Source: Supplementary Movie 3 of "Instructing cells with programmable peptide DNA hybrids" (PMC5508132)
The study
The authors attach short peptides to DNA strands and hold them on alginate-coated glass by pairing with complementary DNA fixed to the surface. They then test how cultured cells respond to the displayed peptides.

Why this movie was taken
It is part of the basic test of the surface with one peptide, RGDS, a fibronectin-derived sequence recognised by integrins. NIH-3T3 mouse embryonic fibroblasts were plated on the RGDS surface; a companion movie shows the same cells on plain alginate. There is no switching of the peptide described for this movie. Single panel, phase contrast, 20× lens, no fluorescent marker; grey levels show cell outlines and bright halos, not any specific protein. One image every 2 min. The printed clock (read as h:min, which fits the frame interval) runs from 00:30 to 11:12; the caption gives a total of 11 h 32 min. Whether the clock counts from plating is not stated. The label "RGDS" names the surface. Scale bar 40 µm.

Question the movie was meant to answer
How do the shape, attachment and behaviour of fibroblasts on an RGDS surface change, if at all, over several hours?

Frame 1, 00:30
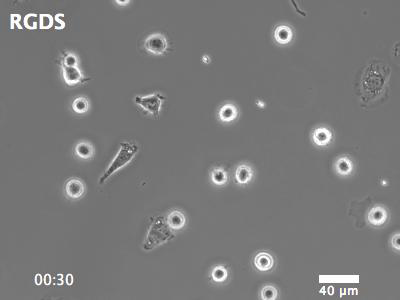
These mouse fibroblasts depend on adhesion: in other work, integrins in their membrane bind the RGD motif of fibronectin, cluster, and connect through talin and vinculin to actin. Actin polymerisation then pushes the cell edge outward, while myosin pulls against the new adhesions and gives the cell a shape and a direction. Here the motif is offered as RGDS on DNA strands anchored to alginate, a polysaccharide with no integrin motif of its own. The experiment asks whether this short ligand is enough to let cells attach, spread and perhaps migrate over hours.

At 00:30 the population is at mixed stages. Most cells are still spheres, tall enough to refract light into bright halos, so they have little spread contact with the surface; whether they are weakly attached or merely resting there, one frame cannot tell. A minority have already flattened: one is triangular with drawn-out corners, one is a wedge with a broad end and a narrow tail, and a few are thin and granular with almost no halo. Fine spikes on some rounder cells are probably filopodia or early adhesive protrusions. The spread in timing may reflect differences in recovery after detachment or in integrin engagement. In the plain-alginate companion every cell in view is still round at the same clock reading, so RGDS probably hastens attachment, if both clocks count from the same step.

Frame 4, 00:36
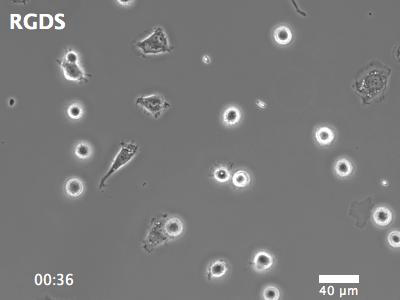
Spreading on this surface can be quick once a cell commits. The spiky, rounded cell near the top drew out one point within two minutes, was roughly triangular by 00:34, and is now a flat, granular, angular cell with most of its halo gone. This supports reading its spikes as early adhesive protrusions. Probably a few integrin contacts held and actin pushed the membrane out around them. Myosin tension may have stretched the edge straight between the anchored corners, but in other fibroblasts contractile bundles take about 20 min to build and spreading can begin as short lamellae with concave gaps between them (PMC6310885), so straight edges need not mean pulling.

The already triangular cell below it has pushed out a new corner on another side, so its shape is still being renegotiated. The wedge cell keeps its tail and barely advances, so polarity alone is not yet giving migration.

Most spheres stay round. Several shift by a few micrometres in different directions while the flat cells hold their places, which suggests loose tethering rather than crawling. One of the paired spheres now shows fine spikes and may be a candidate to spread next.

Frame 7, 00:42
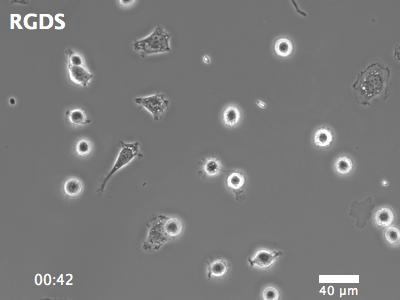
More rounded cells are now committing to attachment, and one of them polarises as it does so. The sphere low in the field put out one arm by 00:38 and an opposing arm by 00:40, and is now a lemon-shaped cell stretched between the two. Probably integrin contacts held at both tips and actomyosin tension between them began to draw the body out; its bright halo shows it is still thick. A second sphere, near the wedge cell, has just grown short protrusions.

The paired spheres began to part after 00:38, from about 19 to 26 µm between centres by 00:42, while the partner grew a fringe on its outer side. Traction from new contacts could have pulled them apart, but loose drift remains possible: a smooth sphere elsewhere slid about 12 µm.

The spiky partner I picked to spread next is still round several minutes after its spikes appeared, so whether spikes predict spreading stays open. The wedge cell has broadened its wide end with a new corner while its tail holds, reshaping more than it travels.

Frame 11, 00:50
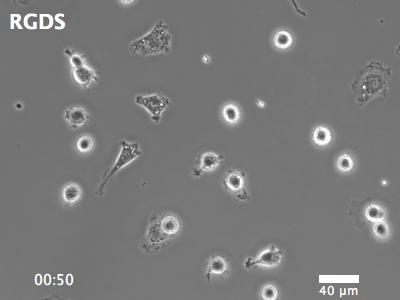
The lemon-shaped cell has broken its symmetry. One tip drew out into a thin stalk with a splayed end, while the opposite end sprouted several spikes by 00:46 and then broadened into a thinner, granular front. Probably the contact at the stalk held while actin-driven protrusion won at the other end. That is polarity, but the body has moved only a few micrometres.

Other cells spread differently. The rounded cell above the left-hand spheres lost its thick halo and gained a fringe on nearly all sides, close to radial spreading. The top angular cell enlarged its footprint.

The spiky member of the former pair has now pushed out a foot, so its spikes preceded protrusion after a delay. Its partner also extended a foot, and their centres are now about 32 µm apart, which favours traction over drift.

Several smooth spheres barely changed. The touching pair beside the faint, thin sheet glided roughly 10 µm toward it without flattening; pulling and passive drift both remain possible.

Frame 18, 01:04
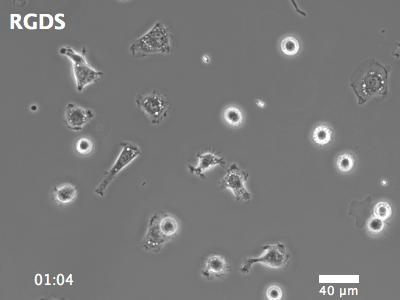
Attachment is now turning into tension: several thick, half-anchored cells flattened into angular shapes almost in place. The two former partners lost most of their halo and stretched between spiky corners, the lower one by about 01:00. Their centres are only slightly farther apart, so spreading, not separation, dominated. The bulbous cell at upper left became three-cornered by 00:58. Probably contacts formed at the tips while actomyosin pulled the margins between them taut.

Shape remains reversible. The triangular cell below the top angular cell filled in its concave sides and became rounder, with a fringe all around, probably as protrusion restarted between its corners. The wedge cell's tail thickened, weakening its polarity. The former lemon-shaped cell advanced its broad front about 7 µm while its stalk stayed attached, so it lengthened rather than migrated.

A left-hand sphere has begun protruding, but several others stay round. The touching pair pivoted and its upper member moved away from the thin sheet, so I now favour loose drift over pulling.

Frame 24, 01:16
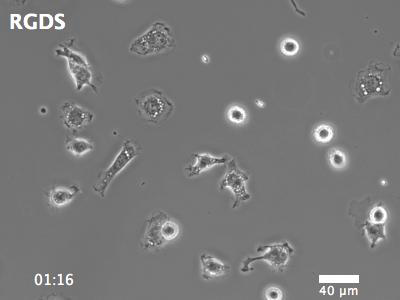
More of the round reserve has committed, and the delay lies in starting to spread rather than in spreading itself. The lower member of the touching pair was a sphere at 01:06, had its first corner at 01:08 and was angular by 01:10, then drew out a pointed foot. The small left-hand sphere became a two-pointed lens just as fast. Probably early integrin contacts must pass some threshold before actin protrusion and myosin tension take over. Loosely resting cells can therefore still be competent to spread; the pair's upper member stays round and has only shifted.

Cells already attached mostly remodel. The former partners met again by 01:12 when the left one sent an arm to its neighbour, their bodies hardly moving. The triangular cell spread more evenly all around, while the wedge cell's tail widened, eroding its polarity further. The former lemon-shaped cell's front grew concave between new arms as its stalk held, so protrusion still outpaces migration.

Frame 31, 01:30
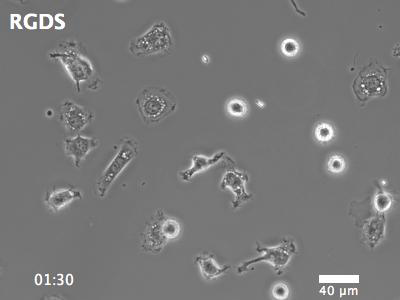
Spreading now takes two steps in the cell beside the thin sheet: quick angular anchoring, then filling in. The lower member of the pair kept its pointed corners until about 01:22, but by 01:26 was a flatter, granular oval with its foot absorbed. Probably actin-driven protrusion restarted along edges that myosin tension had held concave. The triangular cell has gone further, with a thin, clear margin around its granular centre, and the upper-left cell is adding thin margins too.

The pair's upper member, which I had as only drifting, has committed: it grew spikes on its far side by 01:26 and is now drawn to a point there, away from its neighbour.

Tension dominates elsewhere. The former lemon-shaped cell's stalk is straighter and longer, and the left former partner has narrowed as it reached outward. The small left-hand lens became star-shaped, so two poles were not a lasting axis. The wedge cell is nearly parallel-sided, its polarity mostly lost. Several isolated spheres stay round, some shifting a few micrometres.

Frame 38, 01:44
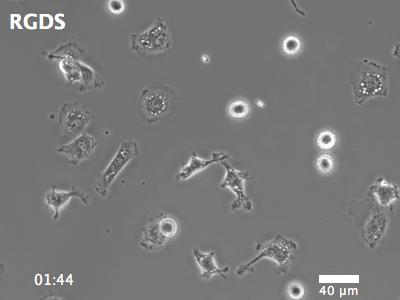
Spreading and retraction are running side by side, and the commitment I saw in the upper member of the pair has held. It stayed a bright, rounded body on its first contact until about 01:34, was drawn to a corner by 01:38, had several by 01:40, and is now low and angular. Probably the first anchor only tethered it, and flattening began once actin and myosin could work between several contacts.

The star-shaped left-hand cell repeats the second step, filling in its concave edges into a thin, granular sheet against its upper neighbour. The former lemon-shaped cell has likewise filled the gaps along its front while its stalk tip stays fixed, so it still does not migrate. The cell below the star went the other way, drawing out a long arm by about 01:40 and then a foot.

Two isolated spheres came into contact by 01:38 without visible protrusions, and a lower sphere slid about 15 µm, which suggests drift with little adhesion.

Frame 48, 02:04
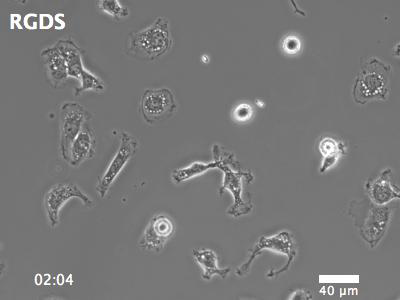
The round reserve keeps shrinking, and drifting again proves no sign of incompetence. The lower of the two touching spheres grew a foot by about 01:54 and was a pointed wedge by 02:04, while its neighbour stayed round and is probably now perched partly on it. The sphere at the top edge became angular by 01:54, and the lower sphere that had slid has now lost most of its halo.

Filled-in edges are not permanent. The former lemon-shaped cell's broad front gave way to a second long arm from about 01:50, leaving a smooth arc between two feet. Probably myosin tension pulled in the unsupported margin while the tip contacts held. The left-hand long-armed cell instead broadened its body into a crescent.

At upper left, flattening now resolves what I called one cell into apparently three touching cells. The former star-shaped cell has moved alongside its upper neighbour, lengthening their contact, so this is local rearrangement rather than sustained migration.

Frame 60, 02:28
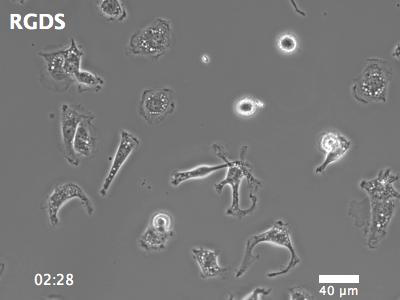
Pulling between fixed anchors now seems to dominate the elongated cells. The right former partner has drawn in its margins to become a branched body with several arms, including a thin new one from about 02:20. The left partner lies along a straight arm reaching across it. Probably tip adhesions hold while myosin draws in the unsupported edges. The wedge cell again has a broad end and a narrow tail, so its lost polarity was recoverable, though it has hardly travelled.

The former lemon-shaped cell shifted its rounded apex about 10 µm away from its two feet, which stayed put. This is real body movement, but the rear has not released.

The perched sphere near the thin sheet is still round: its ringed outline only blurred around 02:20–02:28 while its partner lengthened a foot beside it, which is not spreading. The small four-cornered cell low in the field filled in and flattened. The two isolated spheres have not spread either; one became oval toward a small bright particle, which may be contact rather than commitment.

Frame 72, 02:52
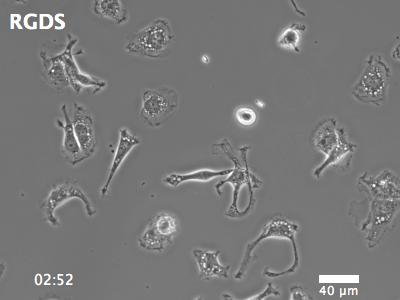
Spreading again starts abruptly after a long delay. The sphere perched near the thin sheet kept its bright ring until about 02:42, then flattened between about 02:44 and 02:52 into a thin, granular fan against its partner. Probably enough contacts had finally reached the RGDS surface for actin to push the membrane out broadly. The upper isolated sphere went more slowly: it put out one thin protrusion by 02:34, kept its round body behind it, and was angular only by 02:52. A first protrusion can therefore precede flattening by nearly 20 min. The other isolated sphere came away from the particle and stayed round about 10 µm from its earlier position, so that contact has not yet led to spreading.

Neighbours can diverge: of the left-hand pair, one narrowed from about 02:34 into a body with drawn-out arms while the other stayed broad and flat. Myosin tension probably dominates in the first. The former lemon-shaped cell flattened its apex between corners while both feet stayed put, so migration remains stalled by an unreleased rear.

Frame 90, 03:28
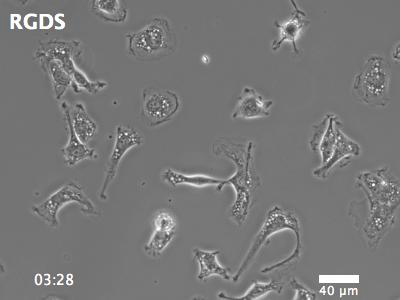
The last freely isolated sphere has now committed, again abruptly after a long wait: it kept its smooth bright ring until about 03:08, sprouted fine spikes at 03:10, had several corners by 03:14, and was low and angular by 03:22. It had met the bright particle again by about 03:02 and the particle stayed at its edge; whether it helped trigger spreading is unknown. The bright cell perched on its lower neighbour remains the main holdout.

Protrusion has regained ground in the branched partner. Its lower arms closed the gap between them by about 03:22 while an upper arm widened into a thin fan, probably as actin-driven membrane filled the space between fixed tips. The recent fan near the thin sheet did the opposite, narrowing into a taut spindle, probably under myosin tension.

The former lemon-shaped cell's apex advanced about 9 µm, yet both feet stayed near their old places, so it stretched rather than migrated.

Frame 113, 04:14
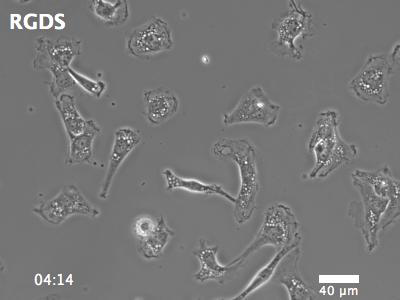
Filling-in now outweighs pulling in many cells. In the branched partner, the upper arm had merged into the body by about 03:58, leaving a crescent with a thin outer margin and a taut inner edge. Its spindle-shaped neighbour's tip held near mid-body, then slipped about 14 µm along that edge between 03:58 and 04:06, so this contact is movable. The spindle near the thin sheet broadened again, and the star-shaped cell near the top edge filled in abruptly after 04:06. The last isolated cell to spread is now a broad, flat triangle, with the particle over its body; uptake cannot be judged.

The former lemon-shaped cell's anchorage finally changed: its hooked foot shortened from about 03:44, was a short stub by 04:06 and had been absorbed by 04:10, though a crossing spindle partly obscures this. Its other tail thinned and now meets the four-cornered cell. Its apex hardly advanced, so rear release alone did not produce migration; perhaps adhesions there simply failed under tension.

The perched sphere only moved around its partner, still round.

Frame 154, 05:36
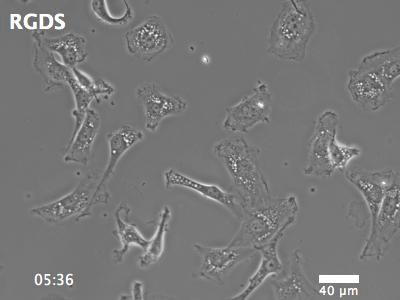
The main holdout has finally spread, so its long delay did not mean it was unable to respond. The perched cell slipped off its partner and was still a smooth sphere beside it at 04:32, was pulled into two points by 04:42, and by 05:08 had become an angular cell beside its partner, joined by a narrow bridge. Probably its partner's upper surface offered little ligand, and flattening began once its integrins reached enough RGDS. The partner meanwhile narrowed into a spindle.

Protrusion keeps winning elsewhere. The crescent cell closed the open loop at its hooked end between about 04:32 and 04:38, thinned into a broad sheet and later met the former lemon-shaped cell, which also spread wider. The spindle's tip, having slipped earlier, fanned out by about 05:08. The star-shaped cell near the top edge is now a thin oval.

Tension persists locally: another top-edge cell is a taut arc, and one of the right-hand touching pair contracted after about 05:08. Contacts are multiplying through spreading and tail extension, with little sustained migration.

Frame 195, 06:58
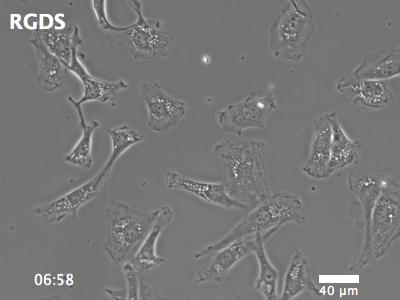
Tension and protrusion have traded places in several cells, so shape stays dynamic hours after attachment. In the left-hand chain, the long tail lying along the lower cell withdrew roughly 25 µm between about 05:50 and 06:18, leaving a thin strand. The lower cell then tapered toward it; probably adhesions at the tail's end failed under myosin tension while the strand kept a link, though which cell owns it is unclear.

The last cell to spread went the other way, flattening from a multi-armed shape into a broad sheet and replacing its narrow bridge with a long contact by about 06:44. The contracted right-hand cell re-spread beside its partner between 06:04 and 06:18, so its contraction was temporary.

The former lemon-shaped cell narrowed, extending a long tail over or alongside the four-cornered cell. Its body stays close by: elongation again without clear migration.

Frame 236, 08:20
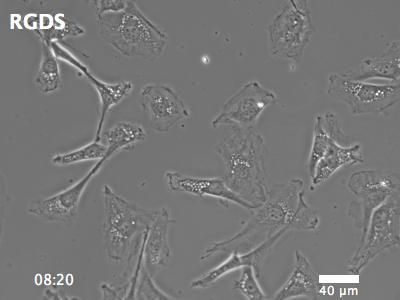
Long cell-to-cell links on this surface are being rebuilt while the bodies stay close to home. In the left-hand chain, the lower cell first owned the link: by 07:12 its broad body tapered into an arm reaching the upper cell. It then shortened and turned sideways, touching the wedge cell's tail by about 08:06, while the upper cell drew out a taut tail to the meeting point. The strand whose owner I left open thus looks first like the lower cell's and now like the upper cell's; probably one arm withdrew as the other extended along it, though their overlap hides the handover.

Protrusion wins in the top angular cell, which thinned and widened from roughly 45 to 65 µm, and in the lower-left spindle, now a flat sheet; the thin oval cell near the top edge kept about the same outline. The four-cornered cell instead became a long spindle beside the former lemon-shaped cell, probably as myosin drew in its sides between anchored tips. Sustained migration remains rare.

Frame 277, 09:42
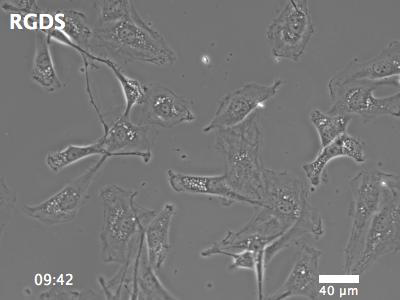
The upper cell of the left-hand chain is moving its body while leaving a fixed tail behind. Between about 08:34 and 09:02 its body pulled off the line of that tail, which remained as a thin strand to the meeting point, its upper junction sliding back along the cell's long arm. The body shifted about 20 µm by 09:42 and made a new foot on the lower cell. Probably old adhesions held as actomyosin reshaped the cell between newer contacts. Peeling of two adhered arms is also possible, so the strand's ownership stays open.

The lower cell nearly doubled its span by 09:02, from about 43 to 77 µm, sending an arm past the wedge cell that then thinned, while the wedge cell's body flattened. The right-hand pair's contact shrank to a narrow waist, consistent with myosin tension.

The particle has kept within about 1 µm of the place it held before this cell spread, while the margin of the last isolated cell to spread withdrew to it. It is therefore probably stuck to the surface rather than taken up.

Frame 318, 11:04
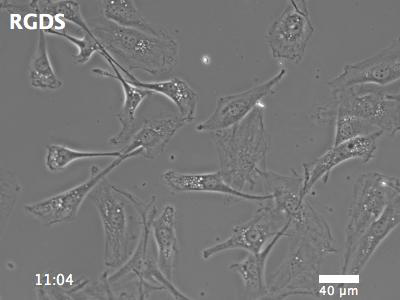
The long link in the left-hand chain has failed by sudden recoil. Its lower end left the meeting point between 10:04 and 10:06, caught briefly beside the chain's upper cell until about 10:26, then withdrew into a small knot at the upper junction by 10:36. Probably its tip adhesions gave way under actomyosin tension. The recoil does not name the owner, because arms of the upper-left cell, the chain cell and the former triangular cell overlap there, and the knot stayed in place, apparently as the knobbed end of a free arm by 11:04. A granular swelling on the upper-left cell's arm meanwhile widened into a foot. The chain cell's own thin foot let go of the lower cell just as abruptly, retracting about 30 µm between 10:36 and 10:38; that edge then re-spread as a thin fan.

The former triangular cell, after touching the chain cell, became a taut wedge drawn out along its arm; their overlap hides the tip.

The right-hand pair's narrow waist was temporary: contact broadened as the upper member flattened, while its partner reached out and from about 10:28 met an arm extended by a distant cell. Remodelling still exceeds sustained travel.

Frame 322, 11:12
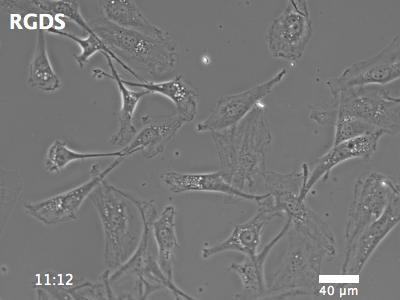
The contact between the upper-left cell's long arm and the former triangular cell, now wedge-shaped, is letting go. The arm still met it at 11:08, but by 11:12 it tapered to a free tip with a gap of a few micrometres, probably because myosin tension outlasted a weak, small contact. The separation clarifies the overlap: the free, knobbed arm now lines up with the former triangular cell's own arm, crossing the chain cell, so it is probably that cell's. The chain cell keeps its own arm to the upper-left cell.

Protrusion continues at the opposite ends. The former triangular cell's thin outer margin rounded out and the chain cell's lower fan broadened slightly, while the bodies barely moved.

As recording ends, nearly all the initially round cells in view are spread or elongated. They remain attached and keep remodelling, with little sustained travel. That fits integrin-supported adhesion to RGDS, but the peptide is not strictly required to flatten: in the plain-alginate companion most cells also spread, later, by about 03:40, and stay more compact to its end at 05:51.

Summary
Fibroblasts on this surface probably attach when integrins bind RGDS. Actin then pushes the margin outward and myosin pulls against anchored tips. At 00:30 most cells were round, with a few already flat. Each began spreading at its own time but usually changed shape within minutes: the former partners were angular by 01:04, the last isolated sphere by about 03:22, and the last perched cell by 05:08. Many first anchored at a few corners, then filled in between them, as the crescent cell did at its hooked end by about 04:38.

From about 02:00, filling in and apparent tension alternated. Margins became taut arcs, arms extended or withdrew, and contracted cells re-spread, as in the right-hand pair by 06:18. By 06:58 nearly all the cells were flat or elongated, with growing contacts. Later, long links formed, thinned and failed by sudden recoil, including two in the left-hand chain between 10:04 and 10:38. Some bodies shifted by about 10–20 µm, but sustained travel was rare through 11:12.

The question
Fibroblasts changed from mostly round to attached, flat or elongated cells, then kept remodelling. Frames at 00:30, 01:16 and 02:28 show the transition, 06:58 shows nearly complete spreading, and 11:12 shows it maintained with long arms and many contacts. Attachment is inferred from flattening, lost halos and tips that hold under apparent tension, since adhesions and forces are not seen.

The companions qualify the role of RGDS. On plain alginate (Supplementary Movie 4) every cell is round at 00:30 and drifts freely, the first flattens around 01:20, and nearly all are flat by about 03:40; they stay compact, with few long arms, to its end at 05:51. RGDS therefore is not strictly required for spreading, but probably brings earlier hold, wider spreading and longer arms. When RGDS is switched off (Supplementary Movie 5), some cells shrink or round up while others stay attached. These are single fields with few cells, and start times may differ. Serum proteins or matrix made by the cells could explain spreading without the peptide. A scrambled peptide in serum-free medium would test this.

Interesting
1. Spreading starts after variable delays. The last isolated sphere stayed smooth until about 03:08 and was low by 03:22; another put out one protrusion at 02:34 but was angular only by 02:52. This could mean an integrin-engagement threshold; the timing is clear, the cause uncertain, and delays also occur on alginate. Vary RGDS density while imaging talin or paxillin, and compare delay with spreading speed.

2. Two spheres perched on neighbours stayed round for long periods, then spread beside them (about 02:44–02:52 and 04:36–05:08). A neighbour's upper surface may offer little ligand; the second had slipped clear of its partner before flattening. I am moderately confident of the association, less of the cause, because isolated spheres also waited. Image in 3D with a membrane label, and place spheres on cells or bare RGDS.

3. Cells elongate and reshape more than they travel, and rear release (03:44–04:10) did not start migration. Adhesions may be too stable, or polarity too brief. I am fairly confident of the behaviour, unsure of the reason. Track cells across RGDS densities, with paxillin imaging, traction measurements and mild myosin inhibition.

